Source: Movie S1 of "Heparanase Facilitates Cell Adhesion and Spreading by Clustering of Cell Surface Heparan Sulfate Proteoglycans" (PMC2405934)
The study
Heparanase is an enzyme that cuts heparan sulfate chains. The authors use heparanase and KKDC, a peptide copied from one of its heparin-binding domains, to test in several cultured cell types whether binding to cell surface heparan sulfate affects cell behaviour independently of enzyme activity.

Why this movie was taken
It is the control of a set of four time-lapse movies. Rat C6 glioma cells were plated in a 6-well plate in complete medium, kept 20 hours in serum-free medium, then given a control peptide with the scrambled KKDC sequence. The other movies use heparanase, KKDC, or KKDC with heparin. Single panel, greyscale transmitted light on an inverted microscope with a stage incubator; no fluorescent marker. Fields were imaged every 10 min for 10 hours; the file has only 22 frames, so the interval or span shown is unsure. No clock or scale bar is visible; scale is not stated.

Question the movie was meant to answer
How do the shape and attachment of serum-starved C6 cells behave over time with the control peptide?

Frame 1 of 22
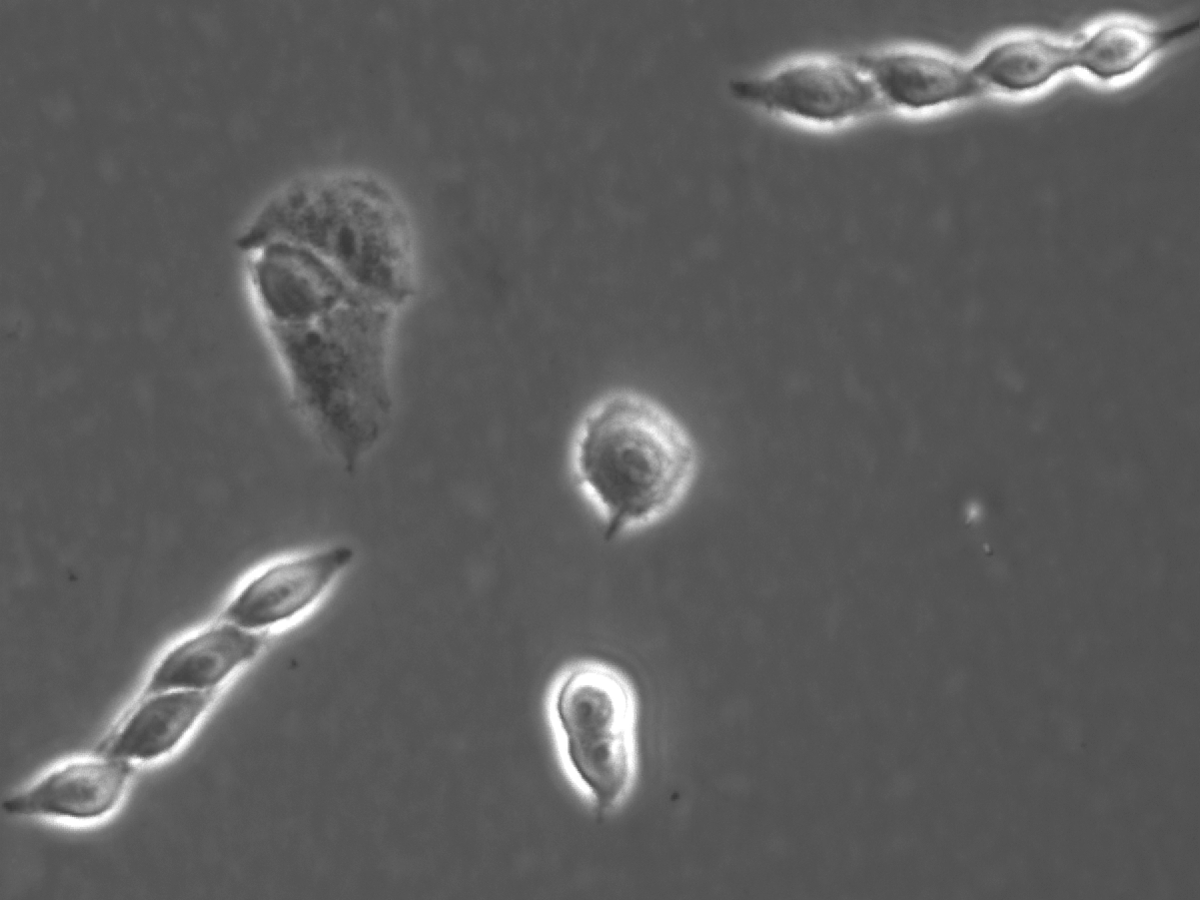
These are rat C6 glioma cells, adherent cells of glial origin whose shape reflects a balance between anchorage to the dish and contractile tension in their actomyosin cortex. In other adherent cells, integrins grip matrix proteins while syndecans, transmembrane proteins carrying heparan sulfate chains, cooperate through PKC and Rac1 to drive actin-based spreading (PMC8268284). Clustering those chains with a heparin-binding ligand could trigger this signalling without any enzyme activity, which is the idea being tested with KKDC. The scrambled peptide keeps KKDC's amino acid composition, and so its overall charge, but not its order. Identical frames are also filed as the paper's KKDC-plus-heparin movie, so the treatment is uncertain, although neither condition is expected to leave KKDC free to act.

After 20 hours without serum, most cells are attached but poorly spread. Two files of four spindle-shaped cells sit end to end, their thick bodies giving strong phase halos and only the end cells tapering into a short process; each file is probably a small clone. One lone cell is rounded with a stubby process and a narrow margin. A compact, two-lobed body nearby has a dark nucleolus in each lobe, so it is probably a tightly joined pair. The exception is a cluster in which two flat, faintly haloed cells flank a smaller, thicker oval one, so starvation has not abolished spreading. Low serum signalling probably explains the compact shapes, but one frame cannot show whether they are stable.

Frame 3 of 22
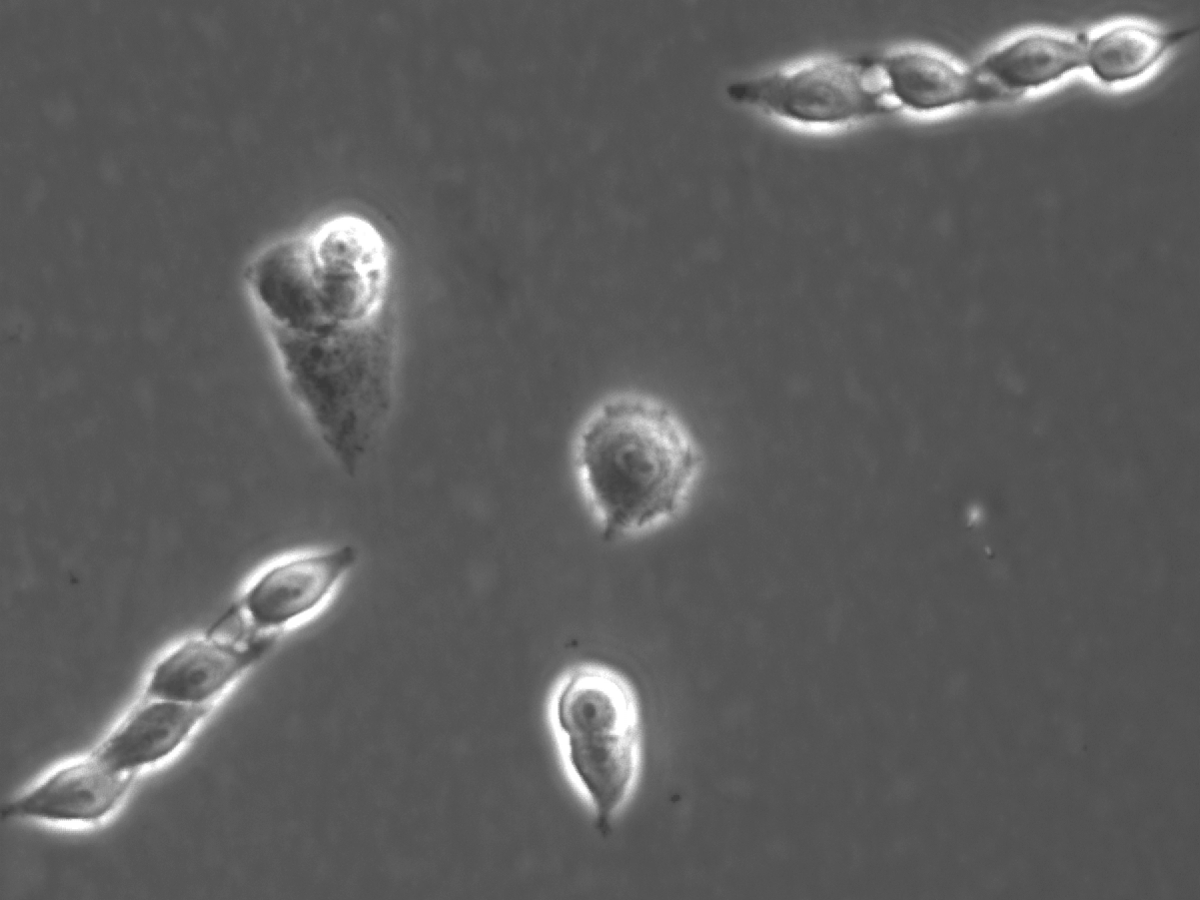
The uppermost flat cell of the small cluster abandons its spread shape, retracting into a haloed dome by frame 2 while its neighbours stay anchored. By frame 3 it shows two rounded lobes, one bright and raised, the other pressed against the cluster. Mitotic entry could do this: in other cells, focal adhesions disassemble and RhoA-driven cortical tension rounds the cell before cytokinesis, so the lobes could be daughters. No chromosome plate or furrow is resolved, so simple detachment and contraction, with the cell folding onto its neighbours, remains possible. Two cells respreading later would favour division.

The other cells stay compact but are not inert. Clear, rounded protrusions, probably blebs or thin membrane folds, appear at contacts within both files, and the upper end cell of one file pulls slightly away, leaving thin strands to its neighbour. The lone cell's margin becomes more ruffled without clear spreading.

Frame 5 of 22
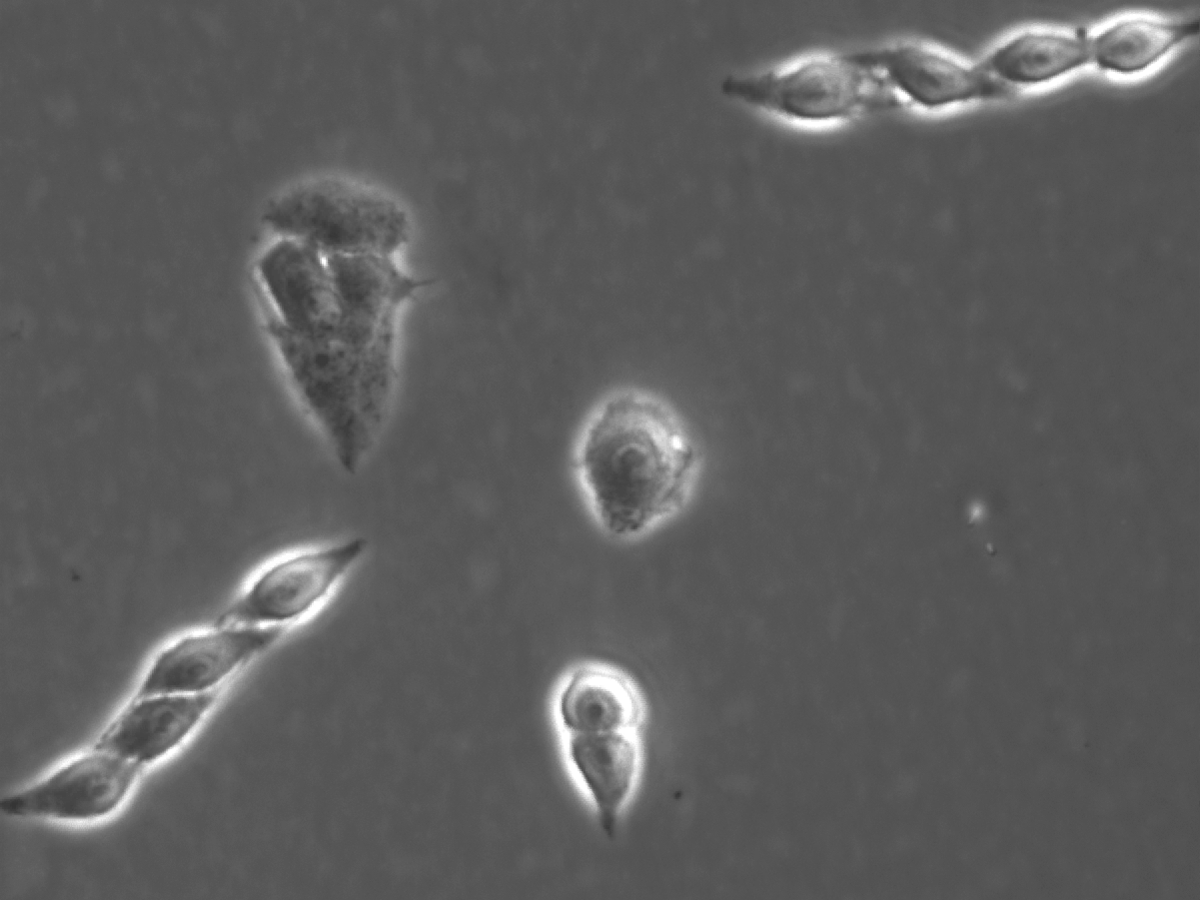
The rounded cell of the cluster has probably divided, and its daughters are gripping the dish again. The raised dome flattens by frame 4 into two bodies with a boundary between them. By frame 5 the outer one has spread as a broad, faintly haloed cap across the end of the cluster, while the other lies beside the oval cell and sends a thin, spike-like process sideways. Two separate respreading cells favour division over simple detachment, although no chromosomes or furrow were resolved. In other cells, integrin adhesions reform and Rac-driven actin assembly pushes out the margin as mitotic cortical tension falls. Starved cells can finish a cycle already begun, so this spreading need not reflect the peptide. The oval cell itself changes from a dome to a longer wedge, and its nucleus comes into view at the end against the lower flat cell, so it is beginning to flatten without dividing.

Elsewhere, cells keep their compact shapes. The lone cell loses its stubby process and much of its ruffling without spreading. Membrane protrusions at the file contacts shrink, and the separated end cell mostly closes up with its neighbour, so that gap was transient. A sharper boundary strengthens the reading of the two-lobed body as a joined pair.

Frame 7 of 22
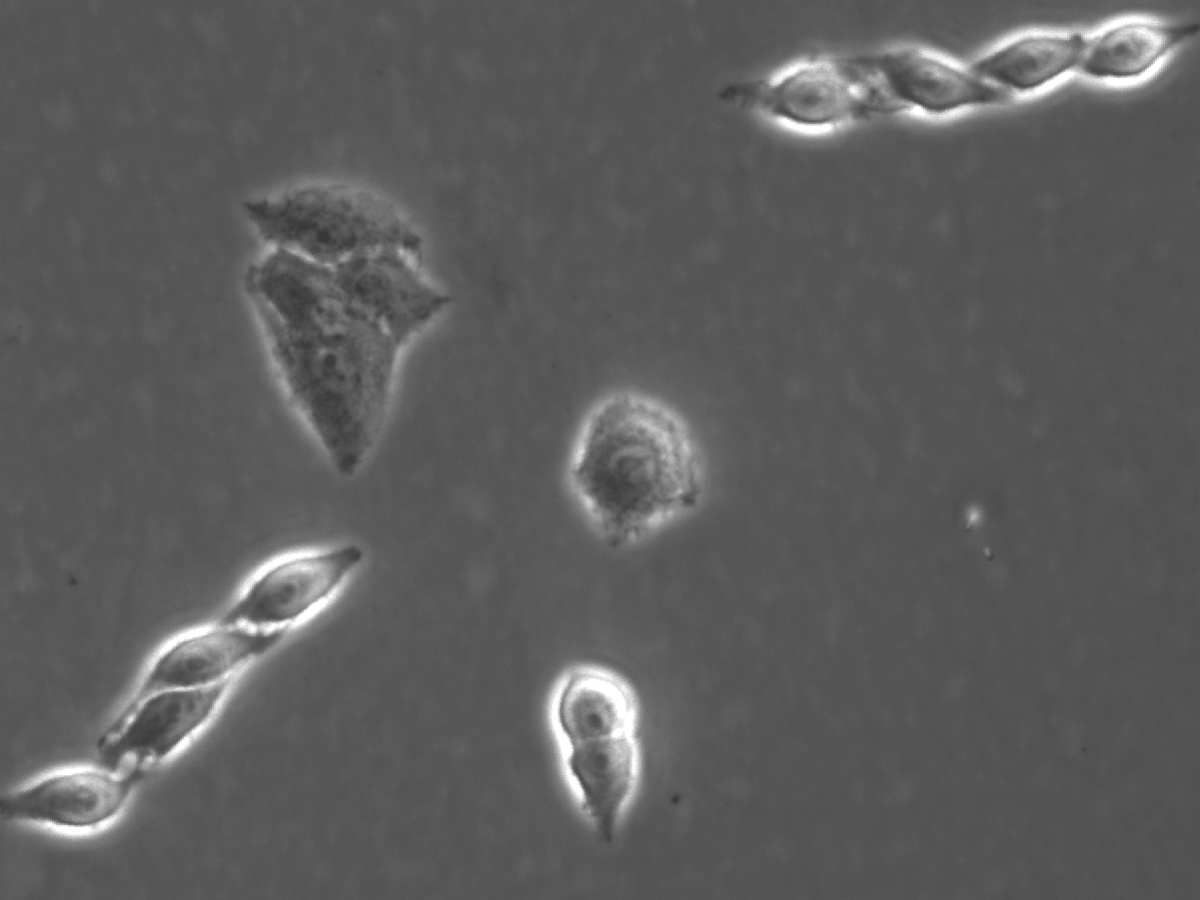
The presumed daughters go from simply respreading to taking on polarised shapes, and four separate nuclei are visible by frame 7 where the cluster began as three cells. That makes division the best explanation for the earlier rounding. The inner daughter's thin spike becomes a hooked process by frame 6 and a broad, pointed lobe by frame 7, so the spike probably found an adhesive foothold that actin assembly then filled in. The outer daughter draws its rounded cap into a longer body with pointed ends, probably where adhesions hold the margin while the cortex between them pulls taut. The oval cell beside them keeps flattening: its bright edge fades and its nucleus stands out, so spreading here is not confined to freshly divided cells.

In the file nearest the cluster, the lower end cell contracts away from its neighbour. Its body becomes rounder and more strongly haloed, hence thicker, and by frame 7 only a narrow bridge with small, bleb-like swellings joins them. The neighbour keeps a blunt, ragged foot there. Local actomyosin pull against a weakening contact would explain this, though the other end cell's gap closed again.

The lone cell's margin becomes angular and its halo weakens by about a quarter from frame 5 while the area inside the halo grows slightly, the first sign that it too is thinning onto the dish. The pair and other file stay compact.

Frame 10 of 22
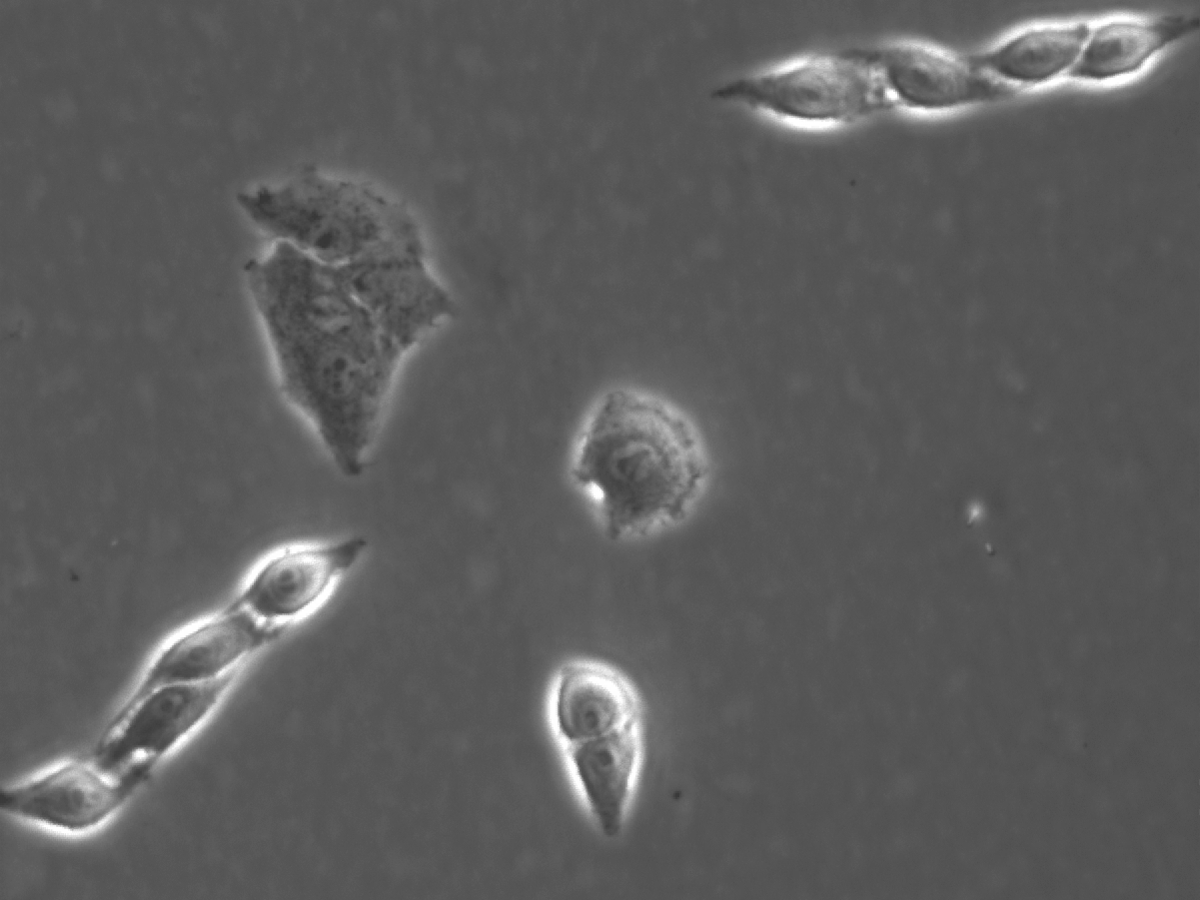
The presumed daughters are completing their return to the flat state and rejoining the cluster. The outer one loses most of its halo as it thins, and its far side extends down to meet the inner daughter by frame 8, closing much of the gap; a bright cleft persists between it and the former oval cell. This fits continued actin-driven spreading on new adhesions, with cell-cell contact probably limiting further advance there. Its free edge still carries fine spikes, and the inner daughter keeps its pointed lobe. The former oval cell is now as flat as its neighbours and its border with the lower cell fades, so all four cells form one thin sheet.

The retracted end cell of the file nearest the cluster is partly drawn back in: its bridge broadens from frame 8, although bright gaps remain in frame 10. This second, partly reversible separation suggests that contractile tension fluctuates while contacts hold. In the other file, the free end cell draws out a longer taper, and the two cells farthest from it press their narrow neck into a flat, sharp contact.

The pair's lower cell lengthens slowly into a cone as the pair's halo weakens, a modest elongation on the dish. The lone cell stays ruffled and keeps thinning; a bright notch at its edge in frame 10 may be local retraction or a fold.

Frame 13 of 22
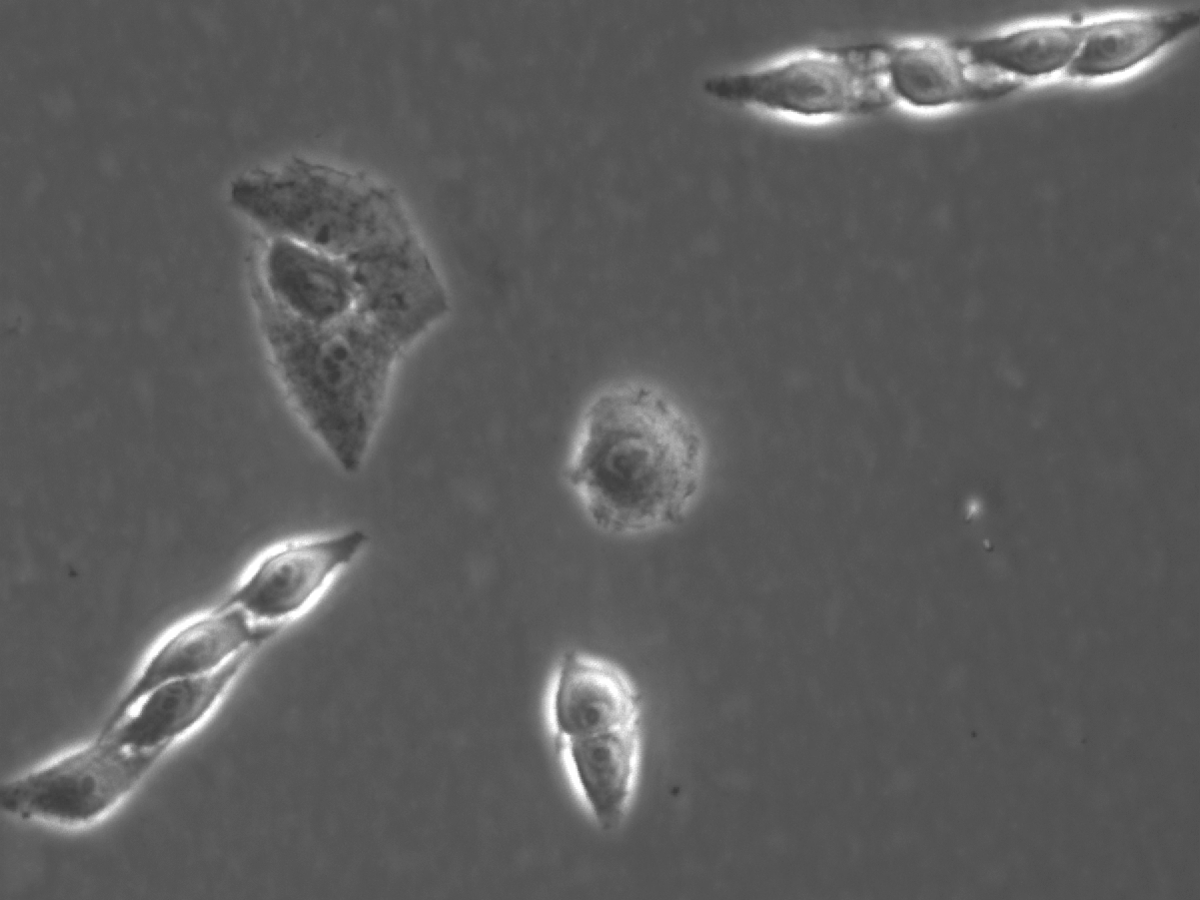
The starved cells are still remodelling their adhesions, and a file cell now spreads quickly. The lower end cell of the file nearest the cluster stays thick until frame 11. It then loses much of its halo by frame 12 and broadens against its neighbour's foot, so it has thinned over the dish. Actin-driven spreading as cortical tension relaxes would explain this. Without division there, it shows that starved cells in this culture can spread on their own, perhaps helped by residual serum-derived or secreted matrix.

In the cluster, the opposite happens to the cell beside the presumed daughters. It gives up the flat form it reached by frame 10 and returns to the compact, bright-bordered oval it had at the start, first along the daughters' side in frame 12 and all round by frame 13. Such a round trip from oval to flat and back suggests reversible contraction or crowding. It could be starting mitotic rounding, but a nucleus still seems visible and no strong halo has formed. The daughters' shared outer edge straightens as their boundary fades.

The lone cell's notch is gone by frame 11, so that was transient; its ruffled margin is now rounder and its halo weaker still. Clear bleb-like folds return at contacts in the other file, whose second cell becomes rounder.

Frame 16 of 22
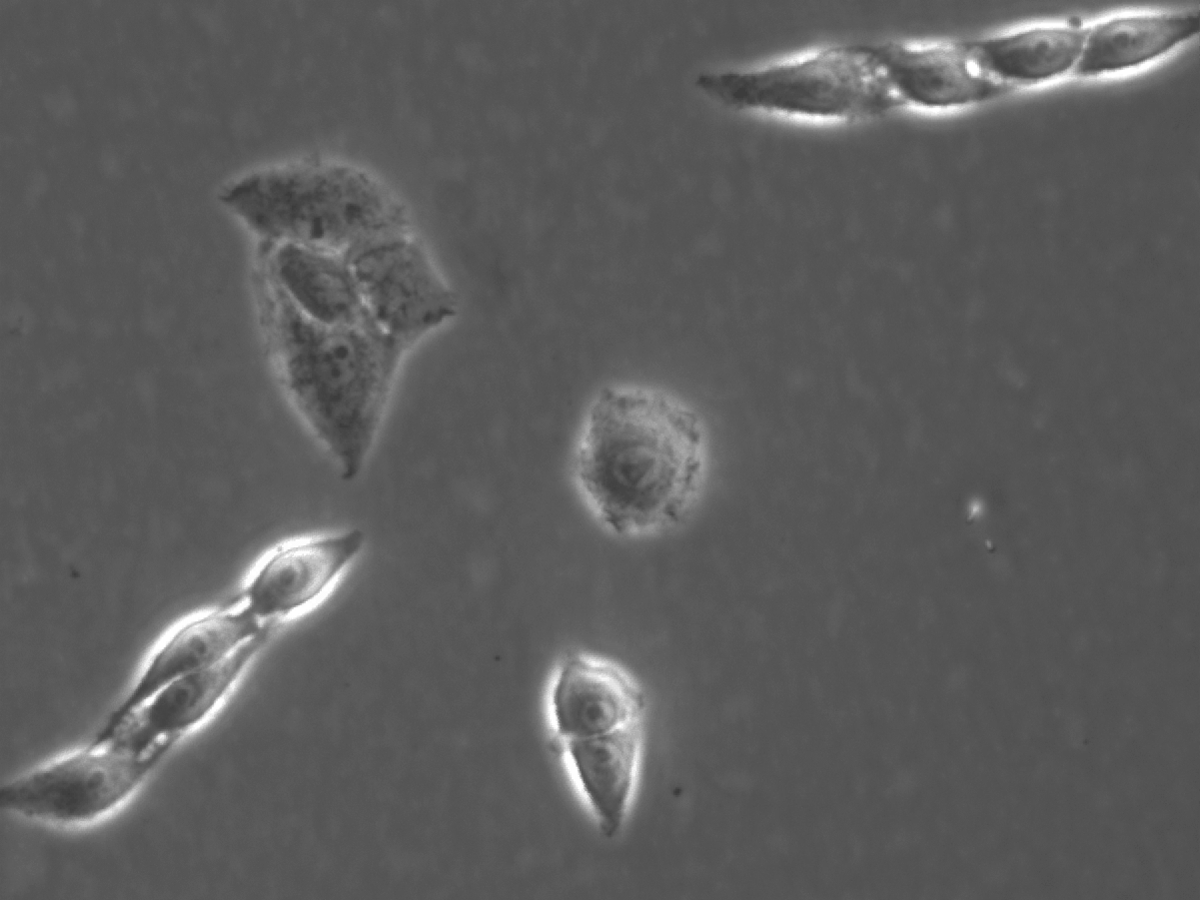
The presumed daughters hold their spread, well-anchored positions. The boundary that had faded returns by frame 15 and is clear in frame 16, with the outer daughter forming a cap and the inner one a compact body whose corner still ends in a dark, spiky foot. Such boundaries come and go as thin margins overlap, so the four nuclei seen earlier remain the better evidence for completed division. The oval cell beside them stays compact, with a faintly visible nucleus and no strong halo. No further rounding has followed, so mitosis is less likely than contraction or crowding by its neighbours.

Elsewhere, contractile tension still fluctuates. In the nearby file, the end cell facing the cluster again draws back from its neighbour, leaving short strands across a bright gap, where it separated earlier. The lone cell's notch returns in frames 14 and 15 and is gone by frame 16, suggesting repeated local retraction and refilling at one edge, probably a weak adhesion site.

Slow flattening continues underneath these fluctuations. In the other file, the rounded second cell lengthens as the clear folds shrink, and its free end cell flattens along its taper. The pair loses about a tenth of its halo as a low margin appears around its rounder cell, so even these compact cells are gaining a little ground on the dish.

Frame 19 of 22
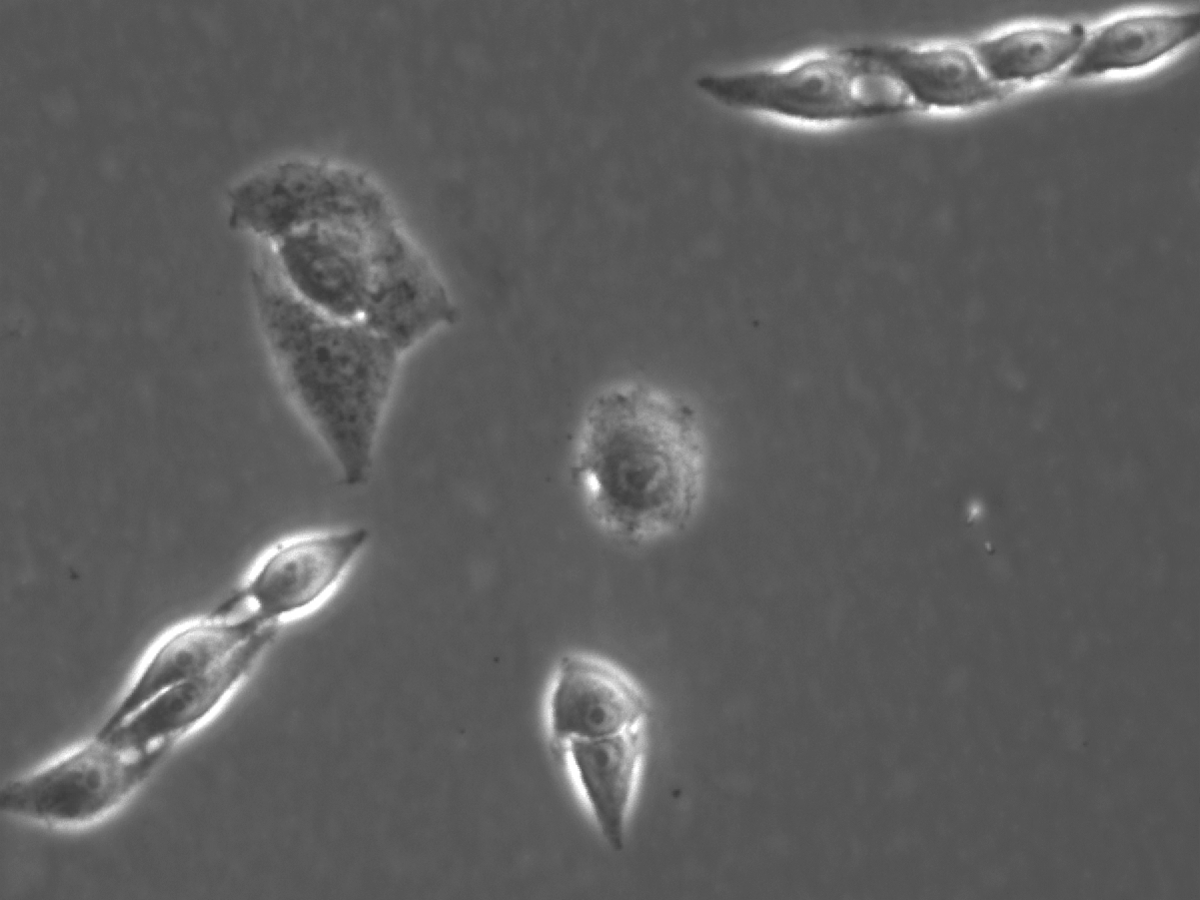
The cells keep reworking their contacts with one another while their grip on the dish changes only slowly. In the cluster, the boundaries among the presumed daughters and the oval cell fade from frame 17. By frame 19 the oval's border with the lower flat cell brightens sharply, so the oval cell is thickening again while its rounded nucleus is still visible. Thin margins probably slide over each other on one side while tension opens a cleft on the other; fusion is less likely. The outer cell's pointed corner shortens to a blunt edge, and the lower flat cell's tip becomes a broader foot, so even anchored margins turn over.

In both files, contractility probably drives the bleb-like swellings. One fills the end-cell gap between persistent strands, and a larger clear one rounds up beside the other file's free end cell. A bright cleft also opens between the nearer file's middle cells, and in the other file the second and third cells press together along a sharp curved border from frame 18. The lone cell's notch recurs, with a transient one on its opposite edge in frame 18, so retraction is not confined to one weak site. The pair loses a little more halo. No cell detaches, and no compact cell spreads abruptly.

